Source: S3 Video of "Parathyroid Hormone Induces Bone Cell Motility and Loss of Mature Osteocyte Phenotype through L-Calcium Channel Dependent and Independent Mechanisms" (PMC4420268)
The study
The authors use IDG-SW3, a mouse bone cell line that differentiates in culture from osteoblast to osteocyte-like cells within a mineralizing matrix, to test how PTH acts on these cells and which signalling pathways are involved.

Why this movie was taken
It tests the role of L-type calcium channels, using the channel blocker diltiazem. Cultures differentiated for 21 days (caption; the methods say 28) were given 50 nM PTH 1–34 (left panel) or 50 nM PTH plus 100 µM diltiazem (right panel). There is no untreated panel. Green is GFP driven by the Dmp1 promoter, marking cells of the osteocyte lineage; cells without GFP are not visible. Widefield epifluorescence, 10x objective, best-focus images from 5–7 planes, one frame every 30 min, from 0 to 46 h (clock printed). The methods say GFP movie stacks were aligned and intensity-normalized, so brightness is not a reliable measure of GFP level. Scale bar 100 µm.

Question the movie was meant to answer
What do the shape and movement of the GFP-positive cells look like over time in PTH, and do they differ when diltiazem is also present?

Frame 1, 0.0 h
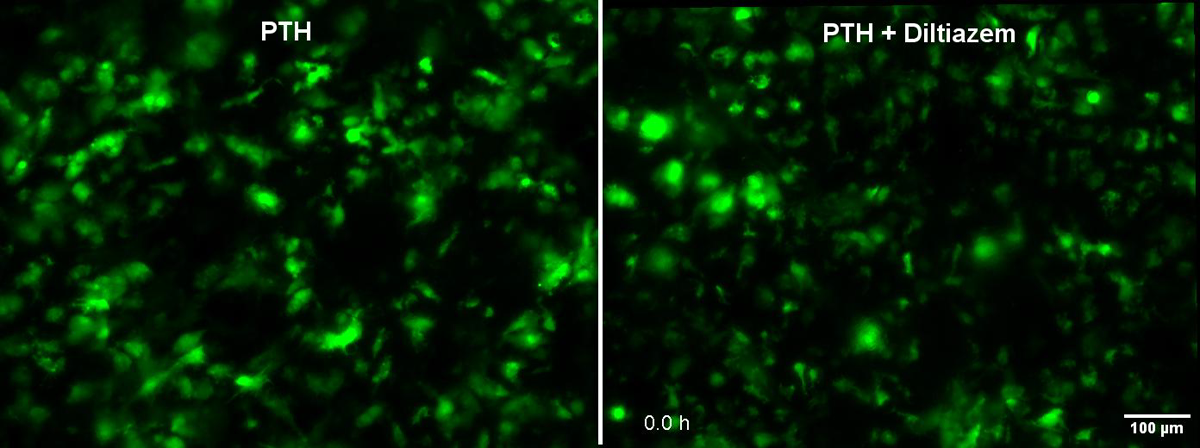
These are late IDG-SW3 cultures, in which osteoblast-derived cells have surrounded themselves with mineralizing collagen and many have switched on Dmp1, a matrix protein gene of early, embedding osteocytes. The GFP reporter fills those cells; their GFP-negative neighbours and the matrix are present but unseen. In bone, osteocytes sit in lacunae, linked by dendrites, and sense PTH through the receptor PTH1R. This receptor raises cAMP and activates PKA, and can also signal through phospholipase C and calcium. In osteoblastic cells, PTH is known to enhance calcium entry through L-type channels, and calcium can regulate actomyosin and adhesion. Diltiazem therefore asks whether any PTH-driven change in shape or movement needs that entry.

At the start, both cultures hold many Dmp1-positive cells at several depths, consistent with a multilayered matrix; the blurred bodies are probably cells outside the best-focus plane. In the PTH culture, many are plump, polygonal or elongated, often clustered, a few with short extensions. In the diltiazem culture, most are smaller and scattered, alongside some large rounded bodies. This difference exists at time zero, so it probably reflects field-to-field variation rather than the drug, and each culture is best compared with its own start. Fine dendrites are mostly unresolved, and one frame cannot show motility.

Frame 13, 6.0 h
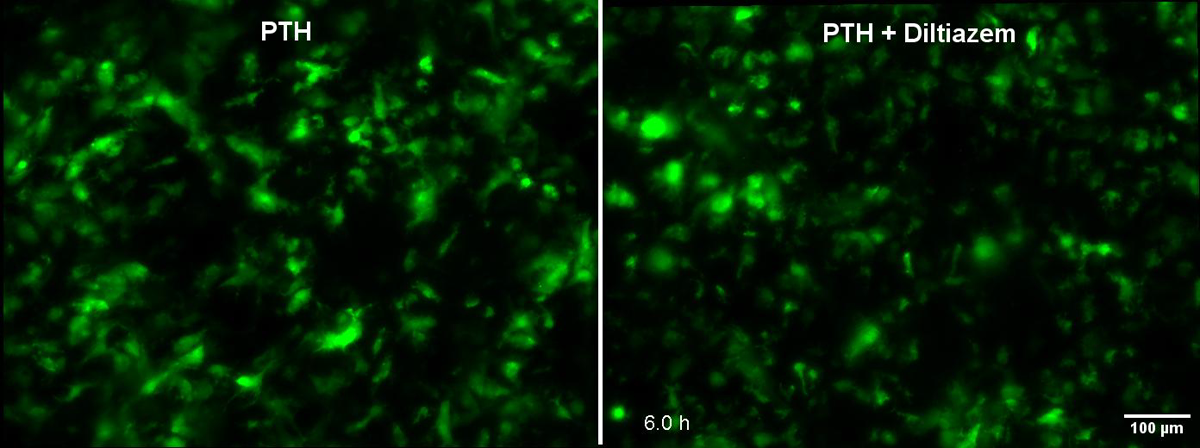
A minority of Dmp1-positive cells in the PTH culture have begun to remodel, while most stay in place, so the early response is patchy. From about 3 h, one cell in a bright cluster pushes out a broad extension that lengthens by tens of micrometres and by 6 h reaches or overlaps a small neighbour. Near it, a plump cell sends a narrower process toward an elongated cell from about 5 h. In widefield, apparent contact may be overlap at different depths. The slow onset fits cytoskeletal and adhesion remodelling, probably downstream of PTH1R–cAMP/PKA signalling, rather than an immediate contraction. However, in the study's untreated control movie (S1 Video) nearly as much of the field changes in the first 6 h (about 4%, against 6% here), so this early movement cannot yet be credited to PTH.

With diltiazem, nearly all cells keep their position and outline. One bright rounded cell disappears between 1.5 and 2 h, probably by detaching or leaving focus, and one large cell becomes somewhat more elongated. This would agree with a need for L-type calcium entry, but the fields differed at the start and too few cells have responded to test it.

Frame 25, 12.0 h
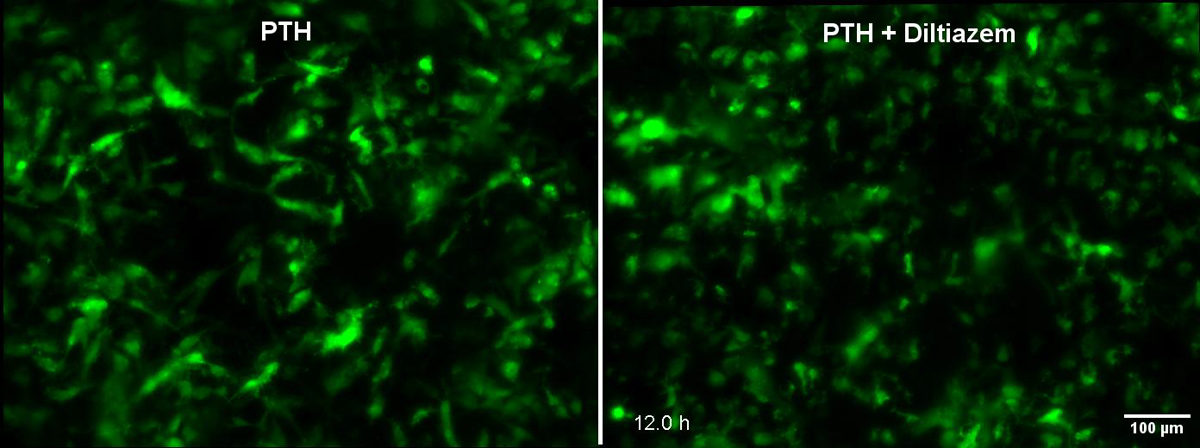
The PTH response has spread from a few cells to many: Dmp1-positive cells are becoming spindle-shaped and some are starting to move. Between 6 and 12 h about a fifth of the PTH field rearranges, against about 5% with diltiazem and 1% in the study's untreated control movie (S1 Video), so this now exceeds spontaneous movement. One broad cell about 100 µm long withdraws its extension from about 8–9 h, leaving a thin tail, and its body becomes compact. The body shifts only about 15 µm away by 11 h and drifts back toward the tail by 12 h, so adhesion release and contraction fit better than committed migration. The plump cell noted earlier stretches into a V, then resolves into two spindles by 12 h. With no mitotic rounding seen, these are probably overlapping cells separating, though division is not excluded. Its elongated neighbour holds a fine process toward another cell from about 8 h, so contacts may also be forming.

With diltiazem, most cells stay in place, but some large rounded bodies in the bright cluster become more irregular or elongated, and by 12 h the brightest puts out a narrow process. The contrast now better supports a role for L-type calcium entry, yet remodelling is not abolished, and without a diltiazem-only culture, general drug effects remain possible.

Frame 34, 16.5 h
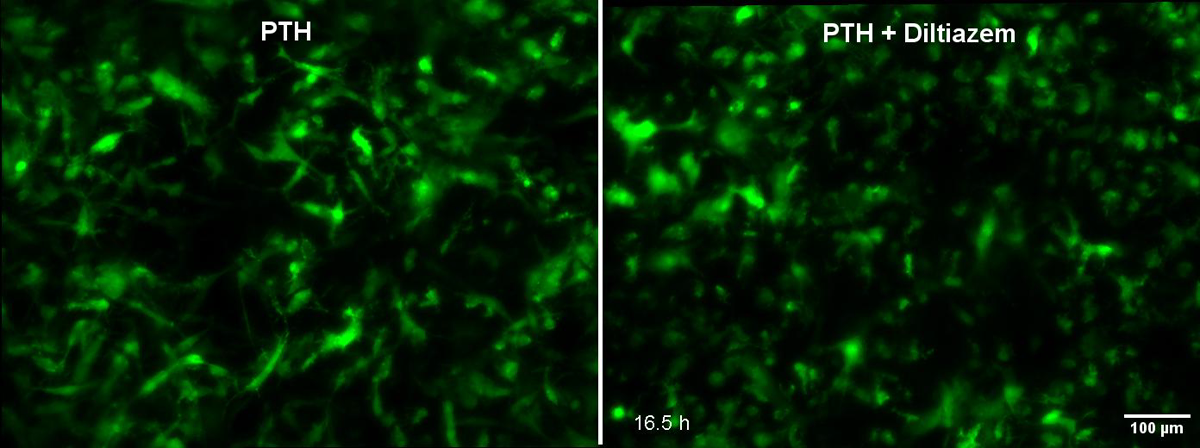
In the PTH culture, remodelling now involves much of the visible Dmp1-positive population, with cells both changing shape and rearranging. The central group of curved, overlapping spindles opens up between about 14 and 16.5 h, leaving a broad triangular cell with pointed arms and a nearby compact cell with several processes. Thin extensions also cross formerly dark gaps. Cells are probably rebuilding adhesions and pulling against matrix or neighbours, though some may be entering focus from other layers.

With diltiazem, most small cells still hold position, but the large cells are clearly not immobilised. One bright rounded cell has a process that sharpens by 15 h into a thin, 60–80 µm arm with a widened tip; its body then shifts some 20 µm the opposite way, so the arm may be a protrusion or an anchored tail. Two other diffuse bodies become narrower or compact and angular. L-type entry thus seems not strictly required for shape change, unless the block is incomplete.

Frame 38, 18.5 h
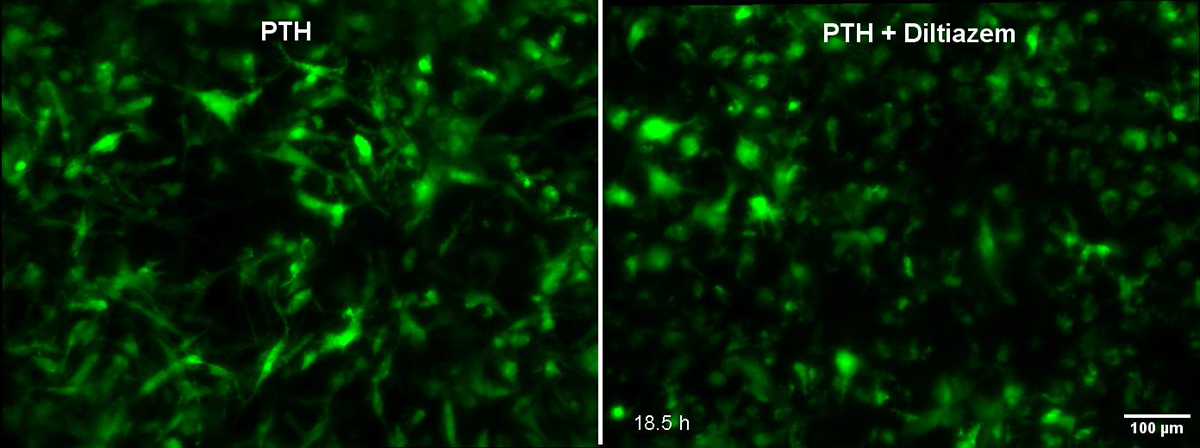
In both cultures, some large Dmp1-positive cells now complete cycles of protrusion, adhesion release and body movement. In PTH, the broad cell that earlier contracted spreads a wide front by 16.5–17 h on the side of its old extension, and its body begins to drift. It then travels roughly 60 µm between 17 and 18.5 h, about 40 µm/h, becoming triangular with drawn-out arms and a long trailing process. This is a sequence of protrusion first and body transport second, as expected when actomyosin pulls the body toward new anchors ahead.

With diltiazem, the body of the long-armed cell moves some 30 µm toward the arm's tip as the arm shortens. This favours an attached leading process that helps pull the body along, resolving the earlier ambiguity. In the same cluster, a cell drops its thin bridge to a neighbour by 17.5 h, compacts by 18 h and puts out short spikes by 18.5 h. Another rounds and travels about 30 µm, without visible division. Most small cells stay put, perhaps because matrix confines them. L-type blockade therefore does not abolish motility in these large cells, although residual channel activity, or stress causing the rounding, remains possible.

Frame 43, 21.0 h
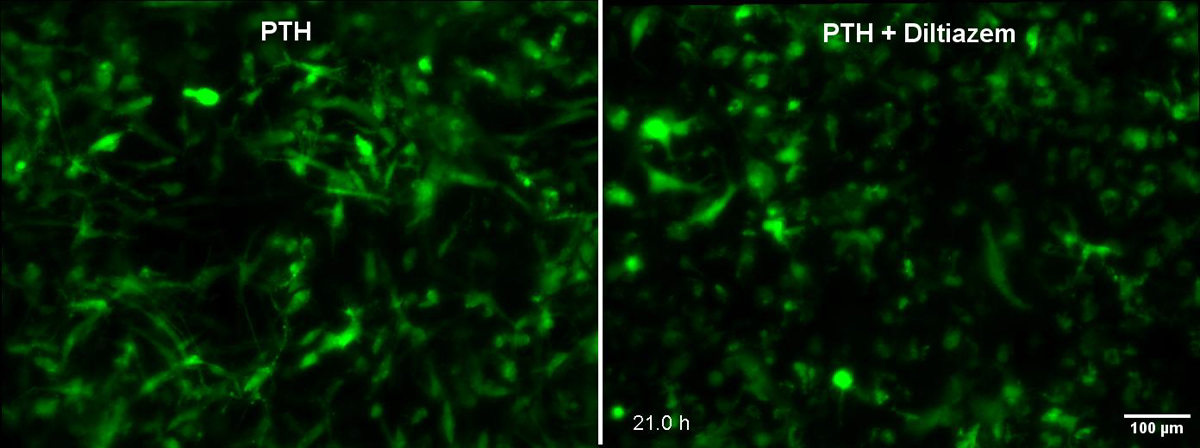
In the PTH culture, gradual remodelling is now punctuated by a sudden loss of cell spreading. The triangular Dmp1-positive cell keeps its arms and extends a thin process toward the central group until 20 h. By 20.5 h it has collapsed into a compact ball about 30 µm wide, leaving arm remnants, and by 21 h it has moved some 40 µm to join one of them. Adhesions probably failed under actomyosin tension, so the body recoiled toward its remaining anchor; early death or mitotic rounding is possible, but no daughters are visible. Nearby, two touching cells separate; one stretches into a thin spindle of roughly 90 µm while the other stays compact.

With diltiazem, a large cell also rounds by 20 h, more gradually, while two others become long spindles. Most small cells still hold position. Because rounding occurs in both cultures, it need not reflect diltiazem stress, and elongation again persists despite the blocker.

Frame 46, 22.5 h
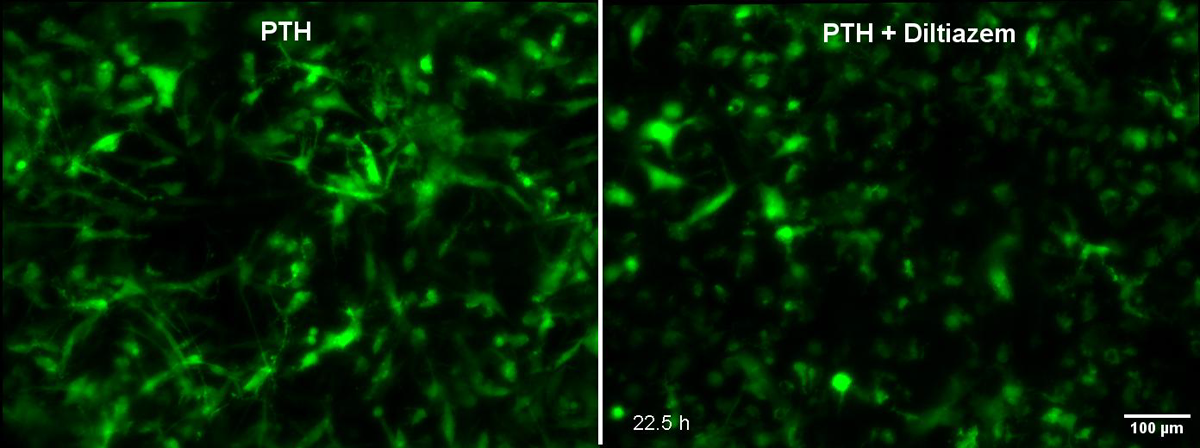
The collapsed PTH-treated cell is alive and migrating: it spreads again within an hour, making death an unlikely explanation for its rounding, and no daughter cells appear. By 21.5 h it has a spiky, diamond-shaped outline, and by 22 h it is broad and triangular. It travels about 70 µm from 21 h, slowing as it spreads, and ends almost exactly where it stood at 16 h, so it has probably recoiled along its own anchored tail. In the central group, a bright compact Dmp1-positive cell stretches into a narrow blade, while the thin spindle beside it shortens to a short body by 21.5 h and is again about 100 µm long by 22.5 h. A nearby cell holds several fine, roughly parallel processes toward a neighbour, resembling dendrites, although contact is unproven.

With diltiazem, one irregular cell rounds by 21.5 h but sends out two thin processes again by 22.5 h, so it too can extend within an hour of rounding. A diffuse cell near it moves some 45 µm closer, and a long spindle shortens to about half its length by 22.5 h, or partly leaves focus. The cell rounded since 20 h has still not re-spread. Renewed extension thus varies from cell to cell under the blocker and does not strictly need L-type entry, unless the block is incomplete; most small cells remain in place.

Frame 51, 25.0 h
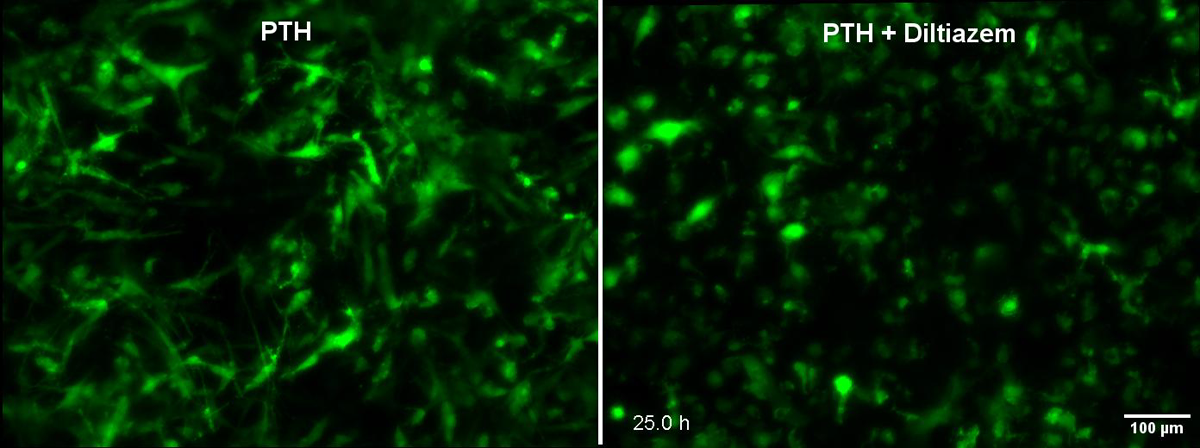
In the PTH culture, released Dmp1-positive cells rebuild their spread shapes. The re-spread migrating cell draws out long tapering arms by 25 h, with a concave margin between them that suggests cortical tension held by new adhesions. The central group loosens further: around 23–23.5 h a curved cell at its base gives way to a triangular one several tens of micrometres to the side, probably the same cell released, which then narrows into a spindle by 25 h.

With diltiazem, several large cells shorten instead. A spindle retracts both ends, going from roughly 120 to 60 µm while its body hardly shifts, so contraction outpaces protrusion without producing travel. A neighbour loses its thin process by 24 h and moves some 50 µm as a compact body; another elongated cell compacts by 24 h and drifts some 40 µm. The cell that had re-extended processes by 22.5 h keeps them until about 24 h but is mostly oval by 25 h, and the one rounded since 20 h has still not re-spread. Blocked calcium entry may shorten the life of new protrusions or adhesions, though drug stress remains possible. One large cell stays spread and elongates, and most small cells hold position.

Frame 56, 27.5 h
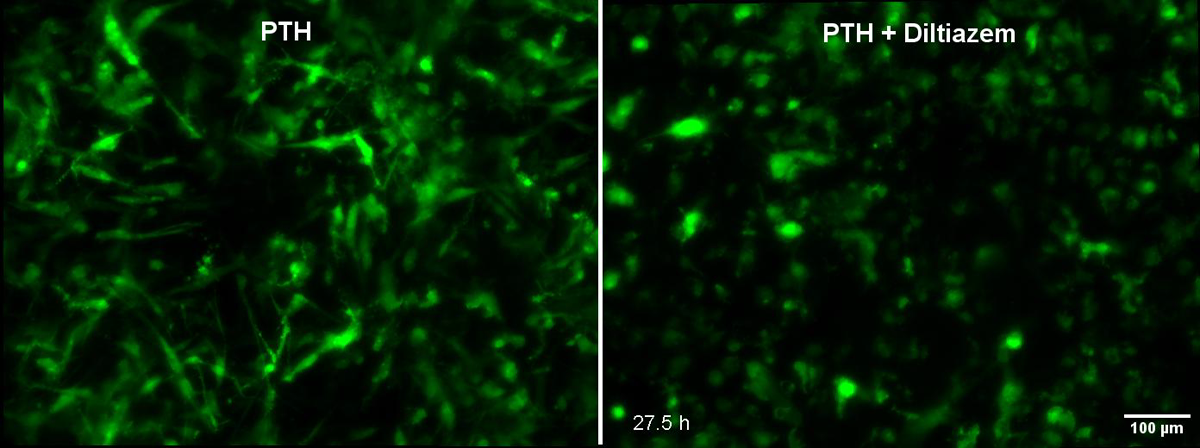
In the PTH culture, the re-spread Dmp1-positive cell turns its tension into directed travel. By 26 h its triangular body has lost one side arm and narrowed into a spindle. From 26 h the cell shifts roughly 65 µm by 27.5 h, fastest in the first half hour, leaving a tail more than 100 µm long that thins and looks beaded by 27.5 h. The long tail suggests that rear adhesions release more slowly than the front advances. Most of the central group is steadier, holding spindle shapes and fine processes.

With diltiazem, motility persists but is mostly compact. A rounded cell glides about 55 µm at a fairly even pace without spreading, and a bright angular cell becomes oval while shifting some 30 µm. A nearby spindle compacts abruptly by 27 h, then becomes irregular. However, another cell broadens from 26 h into a fan-like shape, although overlap with a neighbour may exaggerate this. Blocked calcium entry therefore may favour compact movement, but weakened adhesion renewal cannot explain every cell. Most small cells remain in place.

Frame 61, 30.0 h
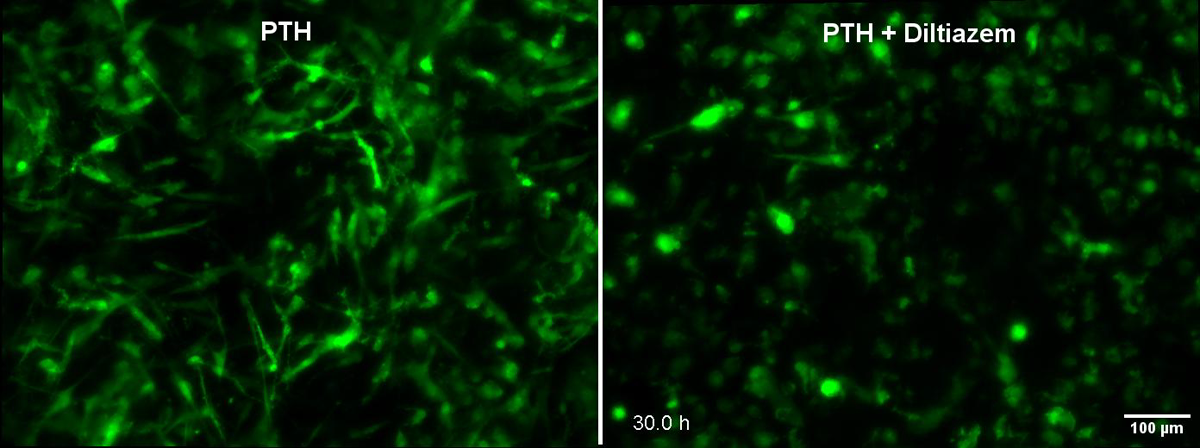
Under diltiazem, some large Dmp1-positive cells still polarize and move, showing that their elongation machinery remains usable. The fan-like cell in my last note now looks mostly like overlapping cells. From 28 to 28.5 h, a compact body separates from it and travels roughly 70 µm by 30 h, while a neighbour appears as a spindle with a thin process nearly 100 µm long. Above them, an oval cell becomes a tailed spindle whose body advances about 30 µm, implying traction ahead and slow rear release. In contrast, an irregular cell rounds by 28 h and glides some 45 µm without re-spreading. Blocked calcium entry may thus bias cells toward compact movement without preventing adhesion. Most small cells stay put.

In PTH, a bent bright shape resolves by 29–30 h into a narrow spindle and a long curved cell, probably overlapping cells separating. The long-tailed migrating cell becomes faint near the field edge, its tail persisting, so it has probably moved out of view or focus. Much of the remaining population holds its elongated shapes.

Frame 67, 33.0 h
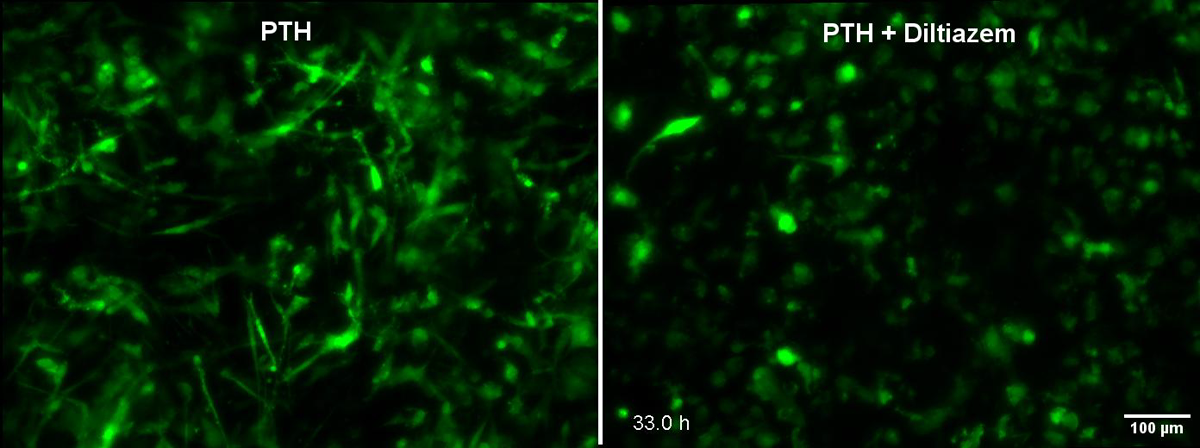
Under diltiazem, some large Dmp1-positive cells still reverse polarity and migrate quickly, but one appears to break up. The tailed spindle holds position until about 31.5–32 h, then shifts roughly 45 µm back toward its tail as that process thickens and the opposite end tapers, so the tail was a firm anchor that became the pulling side. Just beforehand, a neighbour elongates, broadens and moves about 130 µm past the spindle's former front, then compacts with a thin process. Contact could have triggered the reversal, though widefield overlap leaves this uncertain. Another cell glides some 80 µm while staying round. By contrast, the bright cell that had long been gliding as a ball becomes two unequal bodies between 31.5 and 32 h; apoptotic fragmentation or division would both fit at this point. L-type blockade thus permits both spread and compact migration, weakening the case for a general compact bias. Most small cells still hold position.

In PTH, rearrangement continues across more than a third of the field over 6 h, although some bright cells travel little. A narrow spindle draws its body into a teardrop by 31.5 h but keeps a thin trailing process, and a bent cell below the central group gains a slender extension toward it. Retained attachments probably redistribute tension here without much travel.

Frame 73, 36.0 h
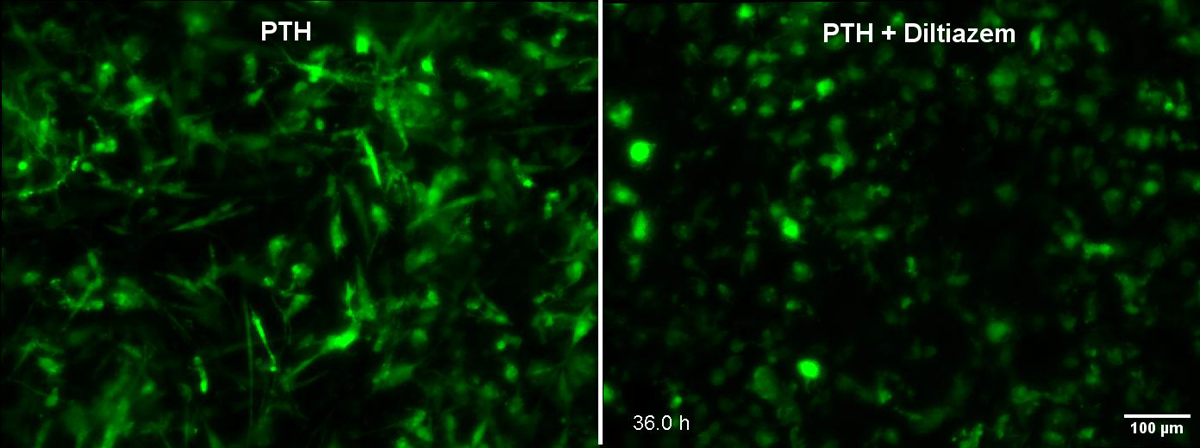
PTH-treated Dmp1-positive cells can move quickly. A long spindle's body is nearly still until 33.5 h, then travels roughly 150 µm along its forward process by 35 h, shortening into a compact body that slows by 36 h. Strong forward traction with rear release would explain this, possibly guided by matrix fibres. Nearby, the teardrop cell re-extends into a narrow blade by 36 h, so its compaction was reversible, whereas a thin spindle elsewhere becomes short by 35.5 h.

With diltiazem, the reversed spindle reels itself another 60 µm toward its anchored tail by 34.5 h, then rounds up nearly in place, as if it had pulled in its last anchor. The gliding round cell turns back and retraces its path by some 40 µm, which hints at a track or tether. A star-shaped cell keeps a long process until 35.5 h and loses it within 30 min, suggesting sudden adhesion failure. Cells are also being lost. The ball that had split into two bodies all but vanishes between 33 and 33.5 h; the loss of both parts makes death with detachment likelier than division. A lobed cell, with a small bleb-like body beside it from 34.5 h, almost vanishes by 36 h: death, detachment or focus loss. Compaction occurs in both cultures, but clear re-spreading appears in this interval only in PTH alone. Most small diltiazem-treated cells remain in place.

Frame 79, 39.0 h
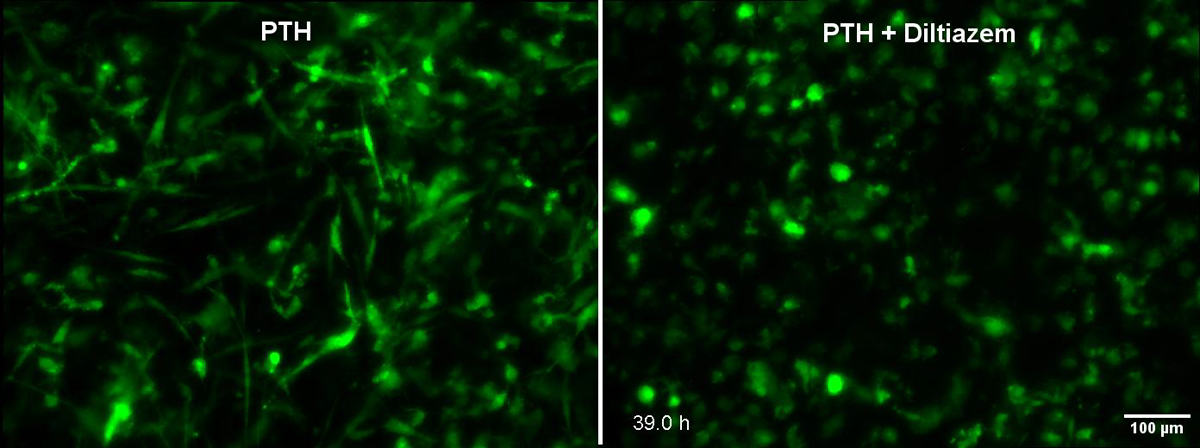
PTH-treated Dmp1-positive cells keep cycling between tension-driven compaction and renewed spreading. A long, thin spindle that had held its place for hours collapses between 36.5 and 37 h into a small body at one end, beside a fixed bright point, then rounds with a thin tail and has not re-spread by 39 h. That single-step recoil suggests that one end let go under actomyosin load and the body snapped to the anchor that remained. The blade that had re-extended by 36 h behaves differently: it shortens to a compact diamond by about 37 h, then from 38 h re-extends as a thin spindle roughly 120 µm long, so its protrusive machinery and adhesions recover for a second time. A further spindle emerges in a sparse area around 38 h, perhaps entering focus.

With diltiazem, compact behaviour dominates. The round cell that turned back continues along its old path for some 45 µm without spreading, and a lobed cell rounds by 38 h. Two cells vanish, each within 30 min, one bright and rounded, probably by detaching, dying or leaving focus; drug toxicity remains possible. Yet another round cell narrows by 39 h, so shape change persists. Most small cells hold position.

